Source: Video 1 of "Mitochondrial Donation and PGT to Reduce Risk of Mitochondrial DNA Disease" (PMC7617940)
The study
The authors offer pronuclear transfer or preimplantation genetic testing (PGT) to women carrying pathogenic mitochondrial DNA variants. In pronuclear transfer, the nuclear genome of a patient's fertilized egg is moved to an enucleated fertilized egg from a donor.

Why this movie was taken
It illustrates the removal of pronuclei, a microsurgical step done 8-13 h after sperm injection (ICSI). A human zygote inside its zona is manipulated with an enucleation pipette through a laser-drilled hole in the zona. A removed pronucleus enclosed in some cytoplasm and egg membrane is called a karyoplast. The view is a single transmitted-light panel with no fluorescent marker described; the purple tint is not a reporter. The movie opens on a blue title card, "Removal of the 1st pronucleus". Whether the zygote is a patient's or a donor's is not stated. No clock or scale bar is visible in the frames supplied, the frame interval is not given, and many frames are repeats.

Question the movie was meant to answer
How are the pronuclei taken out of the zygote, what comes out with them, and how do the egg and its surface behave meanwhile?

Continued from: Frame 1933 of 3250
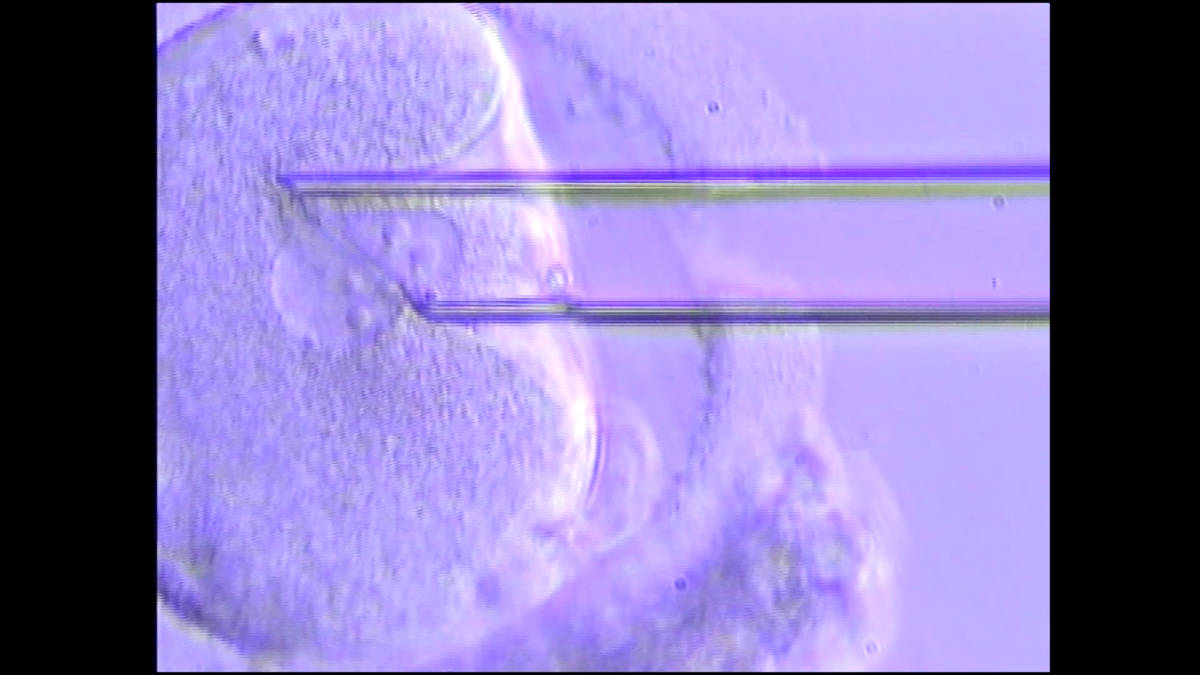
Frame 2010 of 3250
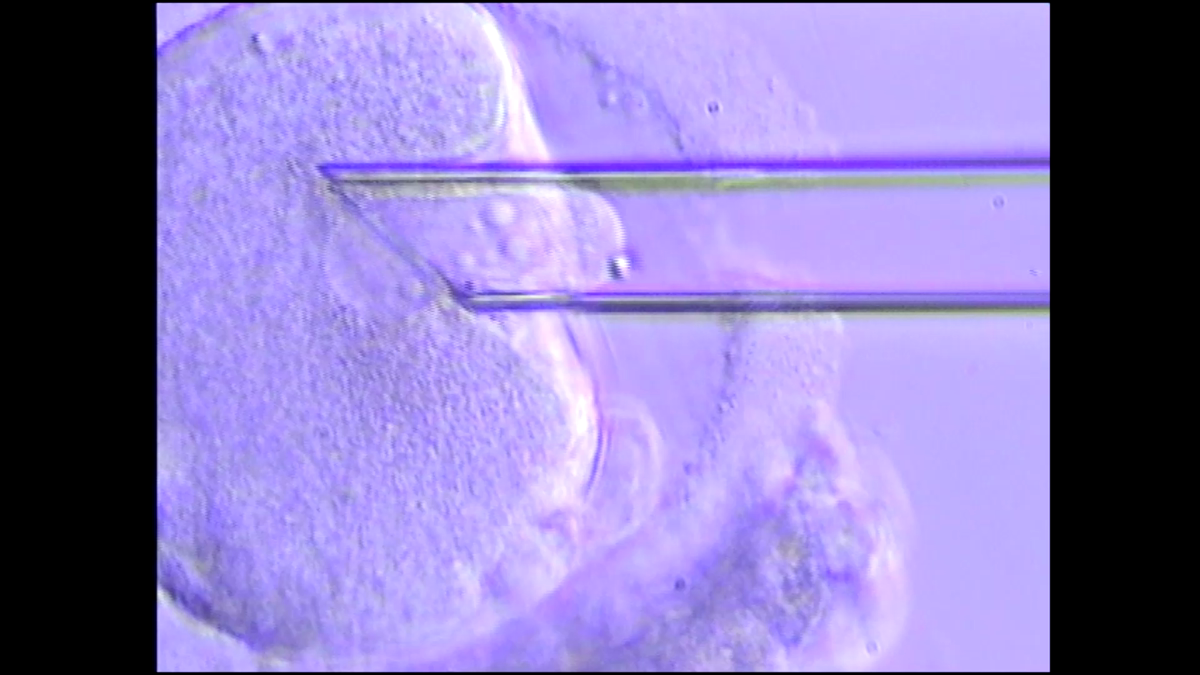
The zygote's second pronucleus is still passing through the pipette mouth, slowly at first and then faster as the pipette begins to back out. The lobe inside the bore lengthens and its nucleolar precursor bodies move deeper and spread apart, while a smaller, rounded part with at least one body remains outside. That remainder follows the retreating tip, so the two parts still behave as one nucleus. No nucleoplasm visibly escapes, which fits a flexible envelope deforming without rupture, although the outline inside is now harder to trace.

The ooplasm ahead also advances under a smooth, rounded membrane that pushes the particle before it. The bulge therefore lengthens relative to the pipette as well as travelling with it, probably because continuing suction draws on membrane slack. The egg's fold becomes shallower as the tip retreats, with no tear or leak. The bulge is still broadly joined to the egg, so no second karyoplast has formed.

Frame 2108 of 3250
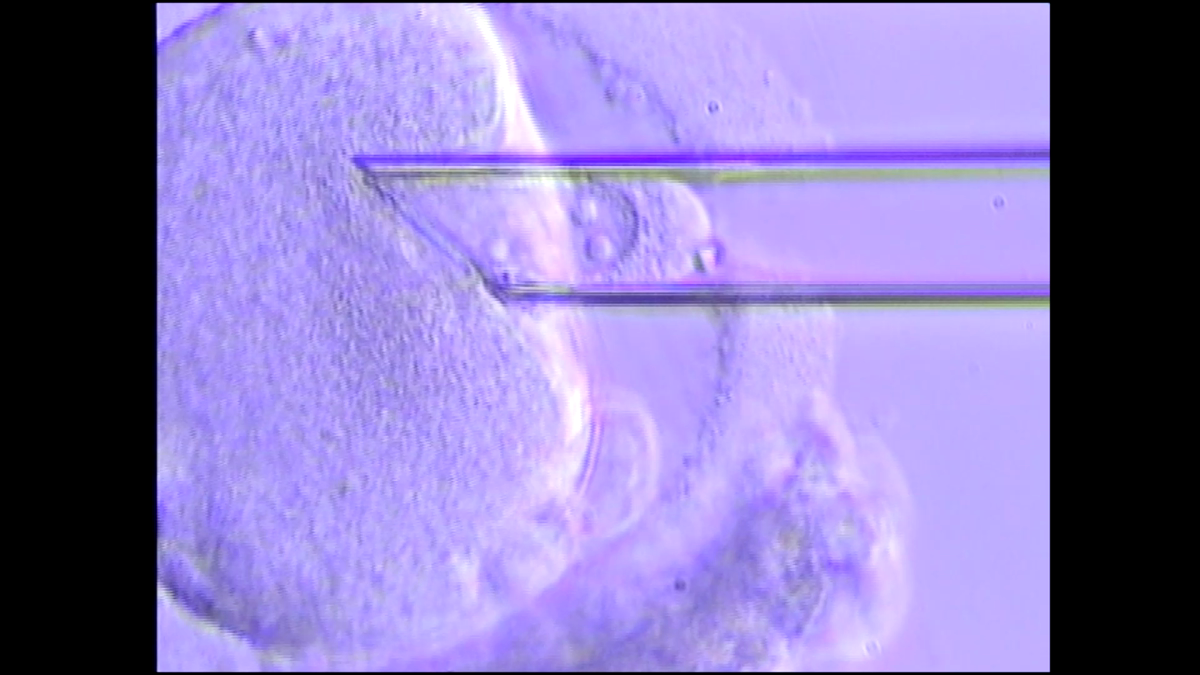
The zygote's second pronucleus has now largely slipped into the pipette, and the clearest new evidence is its envelope. A smooth, curved nuclear edge is outlined inside the bore, with nucleolar precursor bodies close behind it and granular ooplasm in front. This restored rounded edge, with no visible mixing, supports deformation without rupture. The rounded part that remained outside shrinks from view; a body still lies just inside the mouth, so the trailing end is probably the last part entering.

After the brief early retreat the tip stays nearly still, yet the membrane dome, ooplasm and nuclear edge creep forward together, probably under gentle suction. The ooplasm cap keeps roughly the same depth, about half the bore or slightly more, so the nucleus is not overtaking it. This cap, surely with mitochondria, should leave in the karyoplast, unlike the first removal, where granular ooplasm mainly trailed. The egg stays folded around the tip without visible leakage, and no pinch has formed.

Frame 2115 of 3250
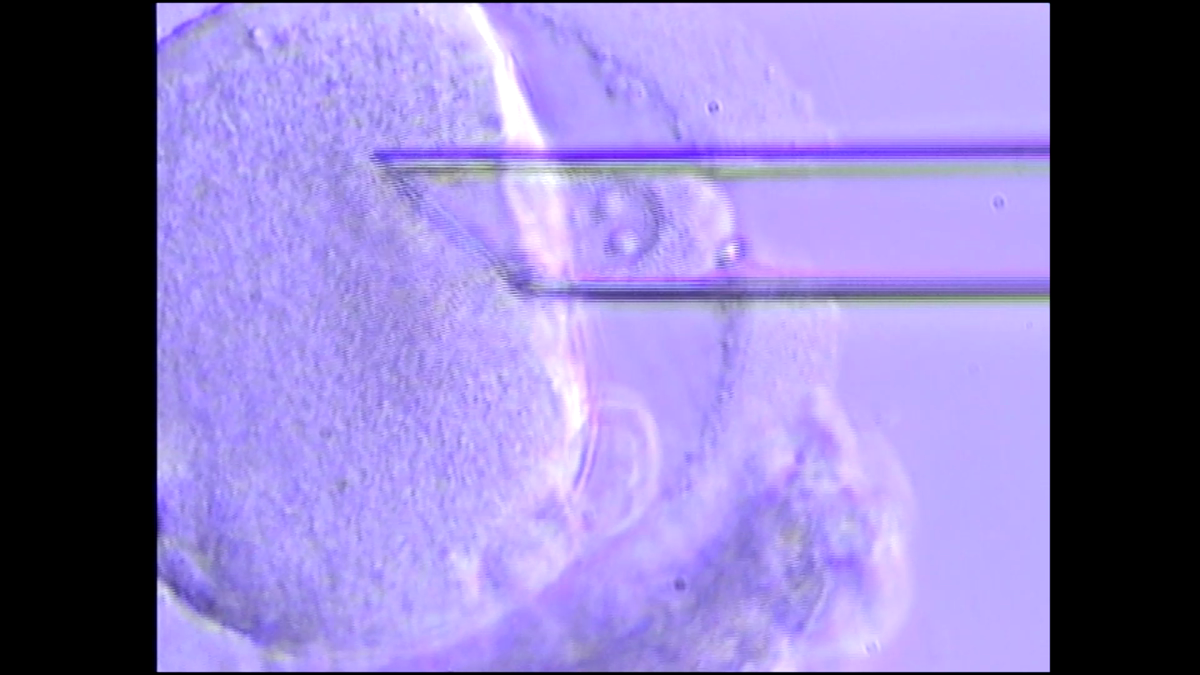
The zygote is being drawn out with its second pronucleus as the pipette starts to withdraw, in a quick pull followed by little further travel. The membrane dome, the granular ooplasm cap, the nuclear edge and the two leading nucleolar precursor bodies all shift outward by about as much as the tip and keep their spacing. Pipette movement, not renewed suction, therefore accounts for most of this step, as in the first removal. The trapped contents travel as one plug.

The rounded nuclear edge stays sharp and ooplasm does not visibly mix in, so the envelope still appears intact. The trailing body near the mouth is no longer distinct, probably because it overlaps the bright egg margin; whether the nucleus has entirely cleared the mouth is uncertain.

The tip remains inside the egg's indentation, while the egg margin farther away barely moves. Membrane slack and a soft cortex probably absorb the pull locally. No neck, tear or separated karyoplast is visible.

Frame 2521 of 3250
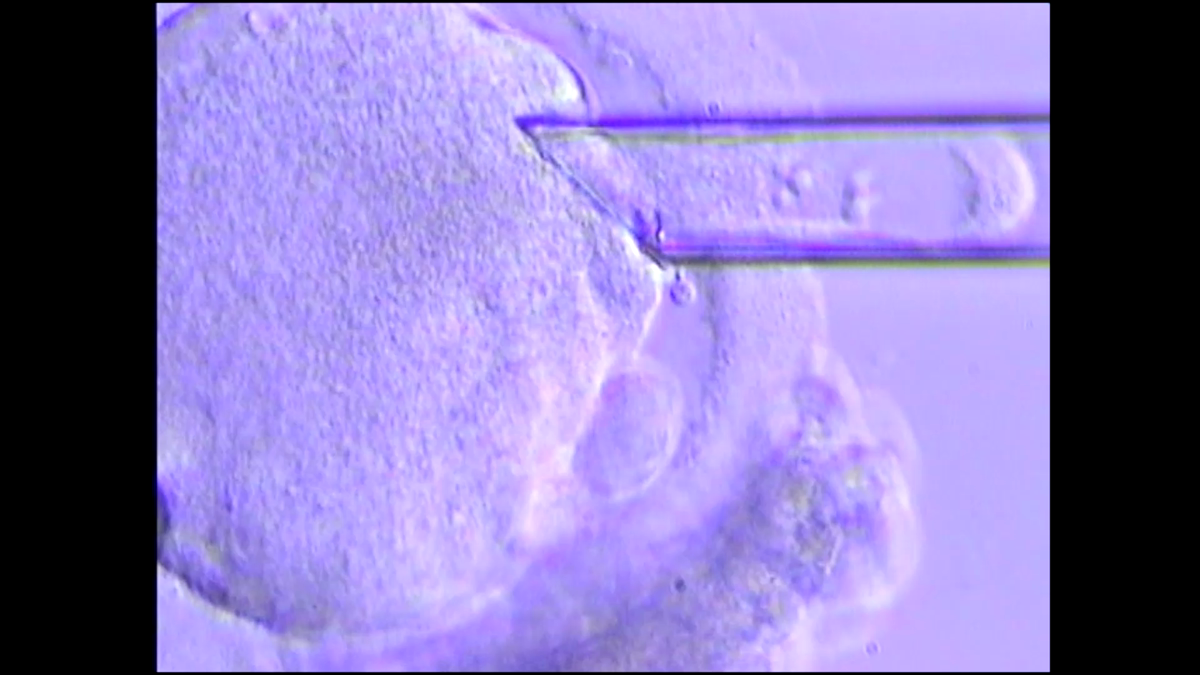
The zygote lets its second pronucleus travel fully into the pipette but does not let go of it. As the pipette withdraws, the egg surface first comes along as a broad cone, then the bridge at the mouth narrows from one side into a short neck. The neck stays about half the bore wide, with granular ooplasm running through it, so this is far from a pinch. No leak or tear is visible, which fits membrane flowing around a soft cortex. The pipette then moves back in, the cone collapses and the egg again rounds up against the bevel. Whether the bridge persists there is harder to see, but nothing shows it breaking.

The plug lengthens inside the bore during the pull, and granular ooplasm now fills the space behind the nucleolar precursor bodies as well as the cap ahead. Both ends therefore probably carry mitochondria, more than the cap alone suggested. The leading nuclear edge stays curved, but the bodies drop back from it, leaving smooth nucleoplasm between, as in the first pronucleus. The nucleus has probably elongated or turned, with no sign of rupture.

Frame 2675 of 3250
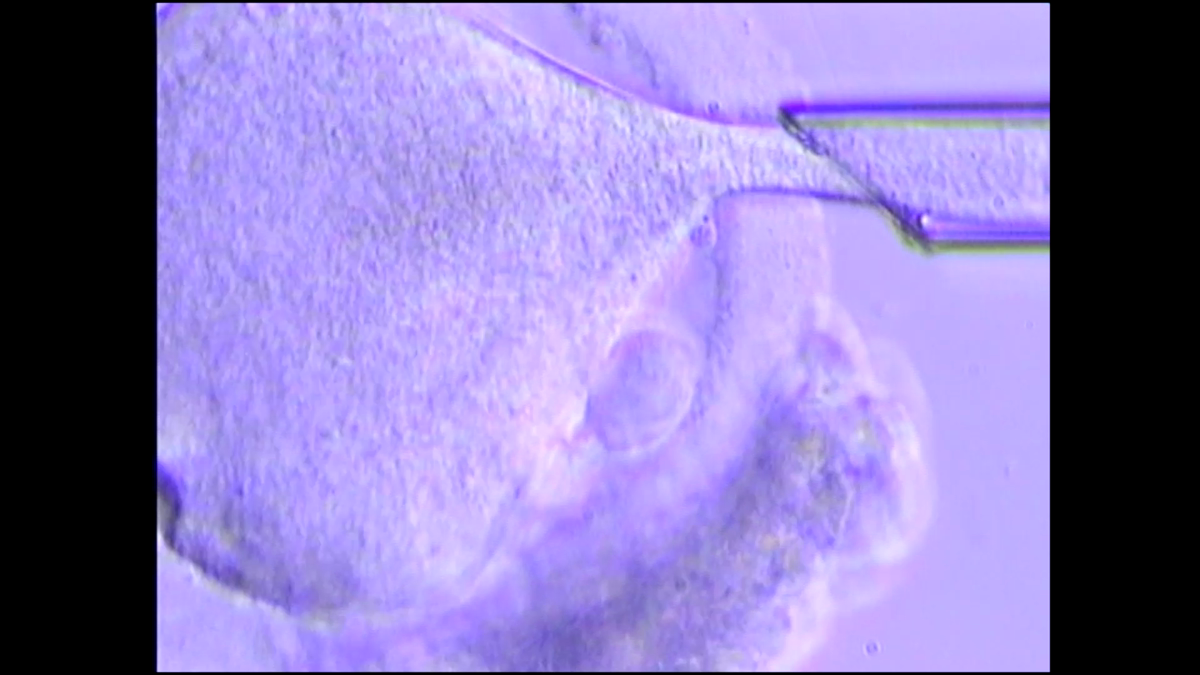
The zygote is still joined to its second karyoplast-in-the-making, and ooplasm now stretches between them as a tether. With the pipette almost still, the nuclear edge and nucleolar precursor bodies first move deeper together, keeping their spacing, while the granular ooplasm behind them lengthens, probably under suction. As the pipette backs out, quickly and then more slowly, the bodies keep pace with the tip until they leave view, so the nucleus still travels as a unit.

The egg surface follows as a smooth cone, drawn into a neck through the zona opening and narrower than the bore. Granular ooplasm appears continuous across the mouth, so the bridge survived the pipette's return. The lack of tear or leak fits a soft cortex with membrane slack, and the probable polar body is tugged slightly with the surface.

A long trailing column risks carrying extra mitochondria, depending on where the membrane pinches. No pinch is visible yet.

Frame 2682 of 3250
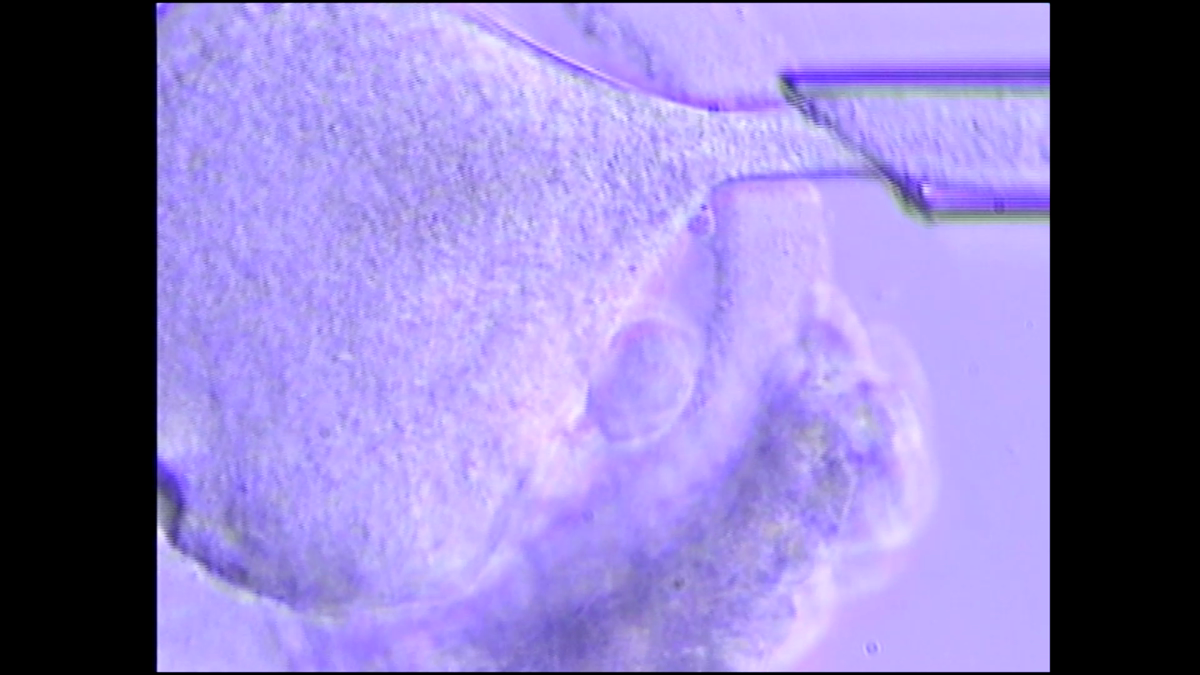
The zygote stays joined to its would-be second karyoplast, and the bridge now carries a sideways pull back to the egg. The pipette shifts across the zona opening rather than farther out. The neck follows with smooth margins and keeps nearly the same width, with granular ooplasm continuous from egg to bore. The membrane therefore bends without visibly tearing, leaking or beginning to pinch.

The movement fades with distance: the neck, zona edge and probable polar body shift less than the tip, while the far side of the egg barely moves. The pull is probably shared between a pliable cytoplasmic bridge and the elastic zona it passes through. The zona edge could eventually help constrict the bridge, but no constriction is visible.

The pronucleus remains out of view, so its envelope cannot be checked. Only granular ooplasm occupies the visible bore, so the amount of mitochondria carried over still depends on where this column parts.

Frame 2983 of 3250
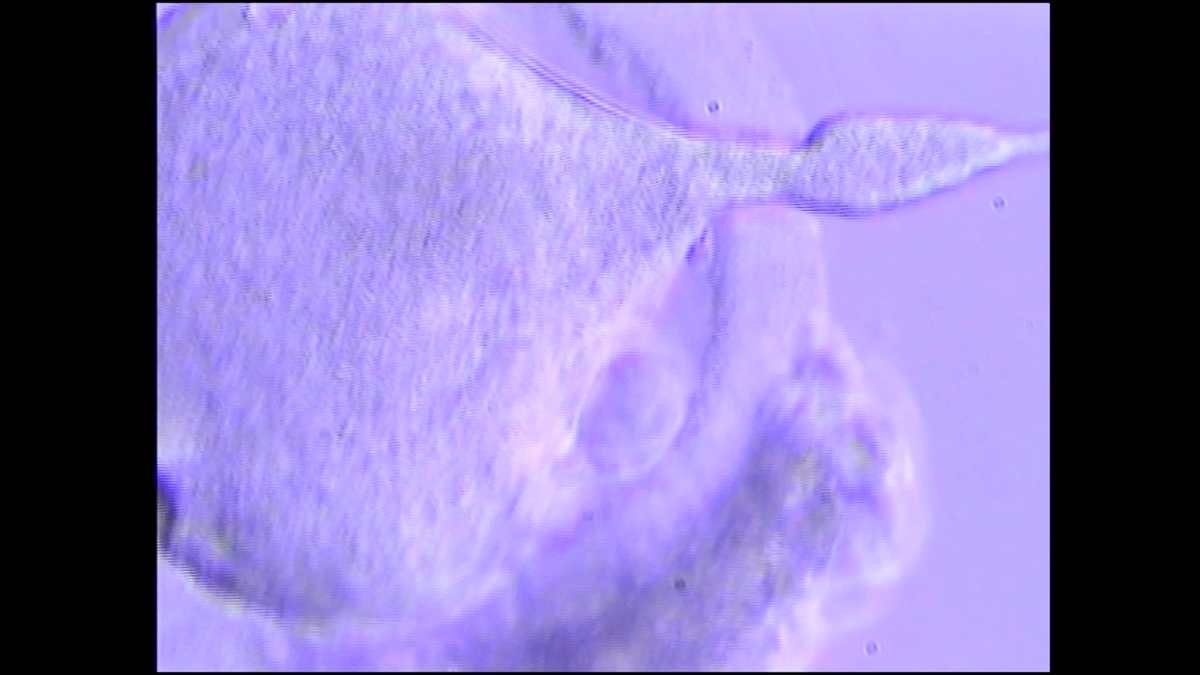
The zygote's cytoplasmic bridge is thinning well out from the egg, while much of the bridge's ooplasm gathers in a spindle-shaped swelling just outside the zona. The pipette first swings sideways and leaves view, bending the bridge sharply over the zona edge. That edge narrows the bridge but does not cut it: the neck widens again once the bridge swings back into line. The zona is therefore acting as a pivot and partial clamp, as I had suspected.

Beyond the swelling, the bridge tapers to a thin strand. Stretching probably drains ooplasm from this weak point, and membrane tension would then favour a bead joined to a thread, especially if the cortex beneath is soft. No leak or tear is visible.

If the pinch comes along the strand, the swelling's ooplasm and mitochondria should stay with the egg, easing my worry about carryover. The strand runs out of view, so whether it still joins the karyoplast is unknown.

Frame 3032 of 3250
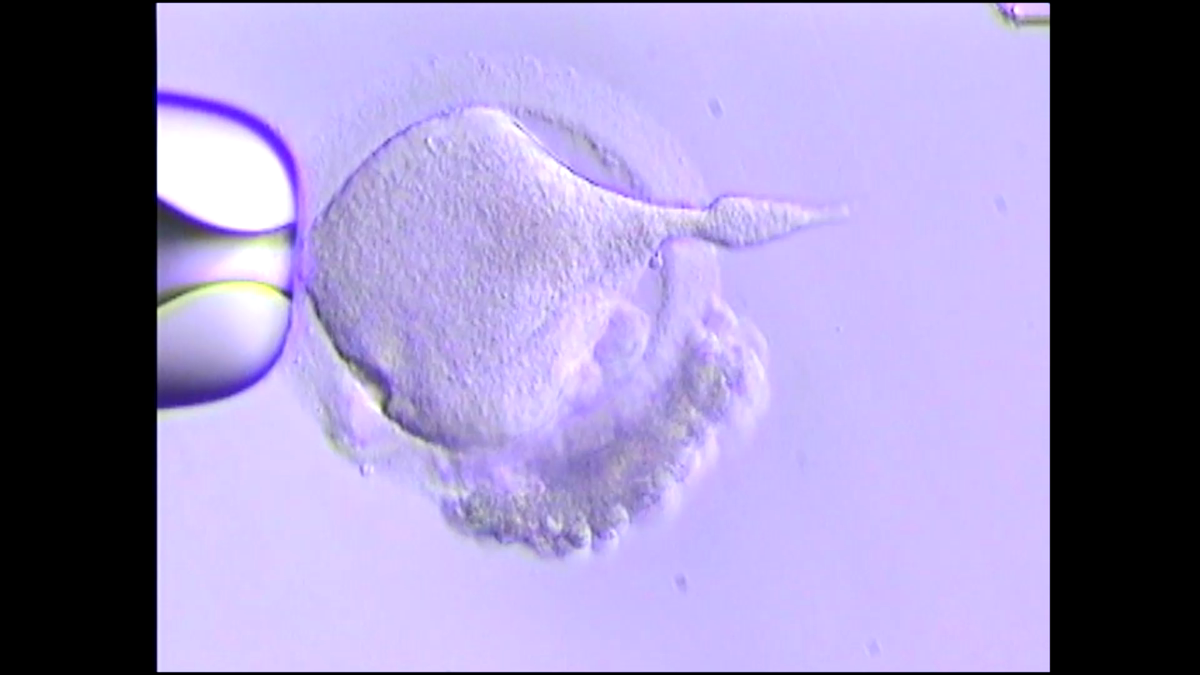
The zygote now appears separated from its second karyoplast, and the surgery leaves behind a large cytoplast. In this wider view the strand ends freely in the medium, not far beyond what was visible before. The enucleation pipette lies well away, and the strand does not follow when it retreats farther. The bridge may already have parted when I last described it; the break itself was not seen.

No leak is visible from the tapered end, so the membrane has probably resealed. The swelling stays joined to the egg, which supports my expectation that its ooplasm and mitochondria would remain behind. Swelling, neck and cone persist with little recoil, again fitting a soft cortex, with the zona possibly holding the neck.

The ooplasm looks evenly granular with no pronucleus, consistent with complete enucleation, though focus and lower magnification limit that check. The egg keeps most of its volume, but the karyoplast is not visible, so its sealing and exact ooplasm content remain unknown.

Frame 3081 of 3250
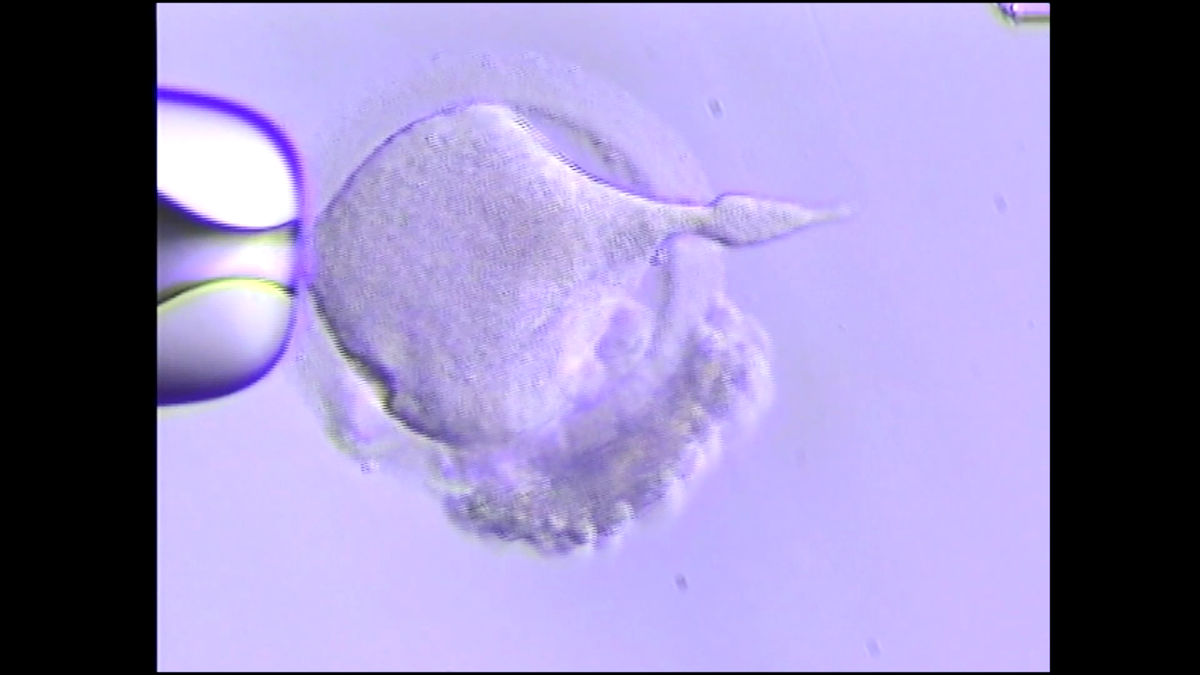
The enucleated zygote did not visibly change over this stretch. With the pipette still away from it, the cone, the neck through the zona opening, the swelling and the tapered strand all hold their shape, and the egg neither shrinks nor spills granular ooplasm from the tip. That adds modest support for a resealed membrane, since an open wound would probably leak or let the cell collapse.

Nothing is pulling on the strand now, so its persistence also fits a slack cortex that generates little contractile force, though the narrow zona opening may hinder ooplasm from flowing back. The ooplasm's slightly smoother texture at the end comes with line-by-line image blur, so it should not be read as mitochondria redistributing. Because many frames may be repeats, the real time covered could be too short to test slow recoil. The karyoplast remains unseen.

